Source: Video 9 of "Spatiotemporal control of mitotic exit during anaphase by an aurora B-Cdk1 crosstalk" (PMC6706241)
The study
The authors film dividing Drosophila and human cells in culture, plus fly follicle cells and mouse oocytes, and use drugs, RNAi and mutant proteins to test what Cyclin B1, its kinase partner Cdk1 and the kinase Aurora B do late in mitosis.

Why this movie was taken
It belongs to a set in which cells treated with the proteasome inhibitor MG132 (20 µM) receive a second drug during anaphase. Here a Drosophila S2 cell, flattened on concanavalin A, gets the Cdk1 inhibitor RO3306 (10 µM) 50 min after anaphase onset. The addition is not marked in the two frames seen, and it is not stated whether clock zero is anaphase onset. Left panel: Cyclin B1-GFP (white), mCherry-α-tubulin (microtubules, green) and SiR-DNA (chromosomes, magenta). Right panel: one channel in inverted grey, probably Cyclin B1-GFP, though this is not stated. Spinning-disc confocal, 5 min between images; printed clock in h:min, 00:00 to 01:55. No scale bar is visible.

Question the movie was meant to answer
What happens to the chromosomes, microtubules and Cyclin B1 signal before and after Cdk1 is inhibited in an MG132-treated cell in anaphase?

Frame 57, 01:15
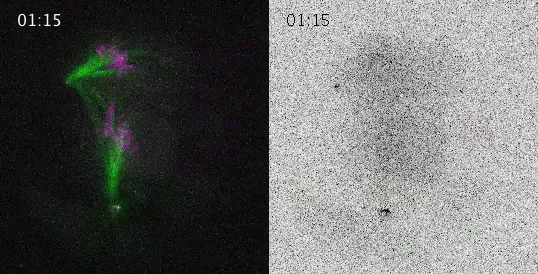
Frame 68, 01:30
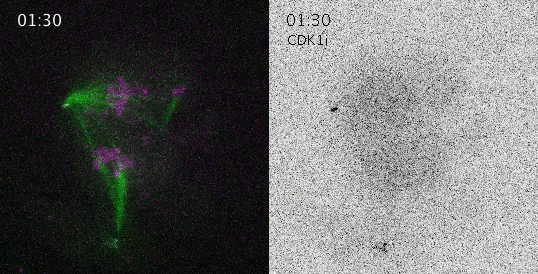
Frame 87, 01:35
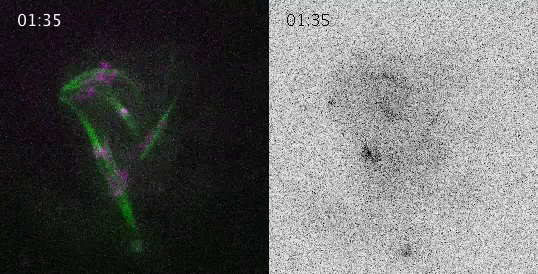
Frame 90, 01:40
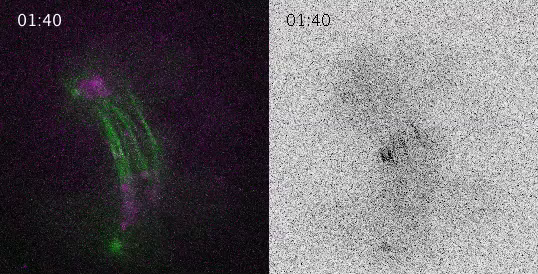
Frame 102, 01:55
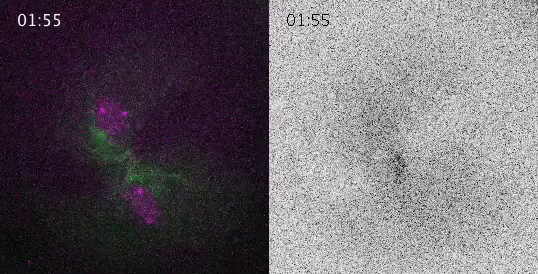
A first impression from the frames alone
Undegraded Cyclin B1 leaves the centrosomes and builds a midzone row after Cdk1 is inhibited. Seen: at 01:30 Cyclin B1 marks the centrosomes and no midzone patch is visible. By 01:35 a strong patch sits on the main bundle, at 01:40 it has become a row across parallel bundles, and at 01:45 it is one cluster, while the cytoplasmic signal does not clearly fall. Inference: midzone recruitment seems not to need Cdk1 activity and may be favoured by its loss, whereas centrosomal retention seems to need it. Cyclin B1 could therefore act as a passenger of a dephosphorylated midzone complex, perhaps one containing Aurora B, after its kinase partner is inactive. The study concerns Cyclin B1 and Aurora B in late mitosis, so a midzone pool may already be described. The less expected part is the opposite response of the two pools in one cell.

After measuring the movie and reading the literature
Cyclin B1 gathers at midzone after Cdk1 block
In one fly cell stalled in anaphase, blocking the mitotic kinase Cdk1 was followed within five minutes by its leftover partner Cyclin B1 gathering at a spot that still overlapped chromosomes, and by ten minutes on the microtubules between the two chromosome groups; the source paper already shows and explains this midzone pool.

What this single cell cannot show comes first: Aurora B and Cdk1 activity were not imaged, no vehicle control carries this label, molecules cannot be followed from pole to midzone, and no other movie repeats the treatment.

A Drosophila cell held in anaphase by a proteasome inhibitor keeps some Cyclin B1, mostly as centrosomal dots over a weak haze. The first reader saw it appear between the chromosomes after Cdk1 was blocked. The gain is real: in 8 of 8 images before the drug label the brightest non-centrosomal spot is wandering noise, and in 5 of 5 afterwards a focus stands at 8 to 13 times local noise. Fifteen bright tubulin points before the drug carry no comparable signal, so bleed-through is unlikely, although Cyclin B1 was slightly raised on microtubules already.

One part needs narrowing. At 01:35 the focus overlaps chromosome signal, so it may start on lagging chromosomes. From 01:40 it lies between the two groups as a row, then a cluster. Four of five post-drug images support a midzone position. Video 7, without Cdk1 inhibition, also has Cyclin B1 spots, but on chromosomes; Video 5 has none of this strength inside the cell.

Both centrosomes dim, less neatly than described. The lower one was already weaker when the drug label appears and is still visible at 01:40, when the midzone focus is at full contrast. Afterwards neither pole can be located, so loss and movement out of view are inseparable. Cytoplasmic signal is flat at first, then falls modestly. 'Leaves and builds' is not shown.

The paper already contains the main result. Figure 3c is this cell, and its last inset displays the cluster. The legend of a Figure 2 supplement states the midzone position after Cdk1 inhibition. Figure 7 and its supplements quantify it when Cdk1 is blocked in metaphase, with Aurora B co-localisation in 7 cells and reported dependence on kinesin-6 and Aurora B activity but not Polo. Elsewhere, Cdk1 phosphorylation is known to restrain the passenger complex and its kinesin. That this route acts in the arrested cell is inferred.

The remaining novelty, opposite responses of the two pools, rests on one cell. Dots near poles or nuclei persist after Cdk1 inhibition in two of the paper's panels, which argues against a simple Cdk1 requirement; fading dots in two others do not settle it, since degradation was not blocked. The midzone gain is confirmed and ordinary for this study; the centrosome claim is not established.

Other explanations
(a) Bundle geometry alone gathers spindle-bound Cyclin B1. For: bundles and focus appear together; Cyclin is slightly high on tubulin before the drug. Against: bright pre-drug bundles give z of 2.7 at most, and Subito RNAi lowers the pool. About 10%.
(b) The focus starts on lagging chromatin/centromeres and only later moves to, or is left at, the midzone. For: overlap with DNA at 01:35; Video 7 has Cyclin spots on chromatin. Against: off the chromatin masses from 01:40. This describes the first step and is compatible with the passenger-complex explanation; it is a full alternative in about 5%.
(c) Centrosomal molecules move to the midzone. For: timing overlaps. Against: the bottom centrosome is still positive at 01:40, when the focus is at full contrast, and cytoplasm is an ample source. Untestable without photoconversion. About 3%.
(d) Bleed-through, focus or scaling: about 2%.
For the centrosomal loss alone: Cdk1-dependent retention, local degradation, loss of pericentriolar material at exit, or loss of focus. Against a simple Cdk1 requirement: pole-associated dots persist to 9 min after Cdk1i (Fig 7-supp 1b) and dots beside nuclei for up to 60 min with non-degradable Cyclin B1 (Fig 2-supp 1b) (that these are all centrosomes is my reading). For it: centrosome dots fade over minutes in Fig 7c and Fig 7-supp 2, where degradation is not blocked.

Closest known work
Nearest, opened: PMC6706241 (the source). Same cell in Fig 3c; same midzone pool after Cdk1 inhibition in Fig 2-supp 1b and Fig 7. Left as new: only the remark that the centrosomal pool dims while the midzone pool grows in this one cell, with no mechanism shown. PMC7337490 (opened, passages): human CPC/MKLP2 transport freed by loss of Cdk1 phosphorylation; the passages found do not describe Cyclin B1 as cargo. Not opened: Mathieu et al. 2013 (Drosophila germ-cell midzone/midbody Cyclin B) and Capalbo et al. 2019 (Cyclin B2 and Cdk1 at human midbodies), both known only as cited by the source (search 33 did not find Mathieu); PMC8595645 (abstract only).

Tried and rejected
The z 6-7 peak at 01:30 is the printed CDK1i label. Pre-drug midzone pool from 00:50: only noise-level peaks in 8 of 8 images. The spot score as a midzone test: rejected as non-specific, because chromatin spots in Video 7 reach z 8.7. My first draft placed the 01:35 focus at the midzone and called it clear of confounds; the DNA check withdrew that. Tubulin bleed-through: disfavoured. Video 1's absence is weak, since its display would hide the faint pool of Fig 7a. Centrosome tracking after 01:40 abandoned.

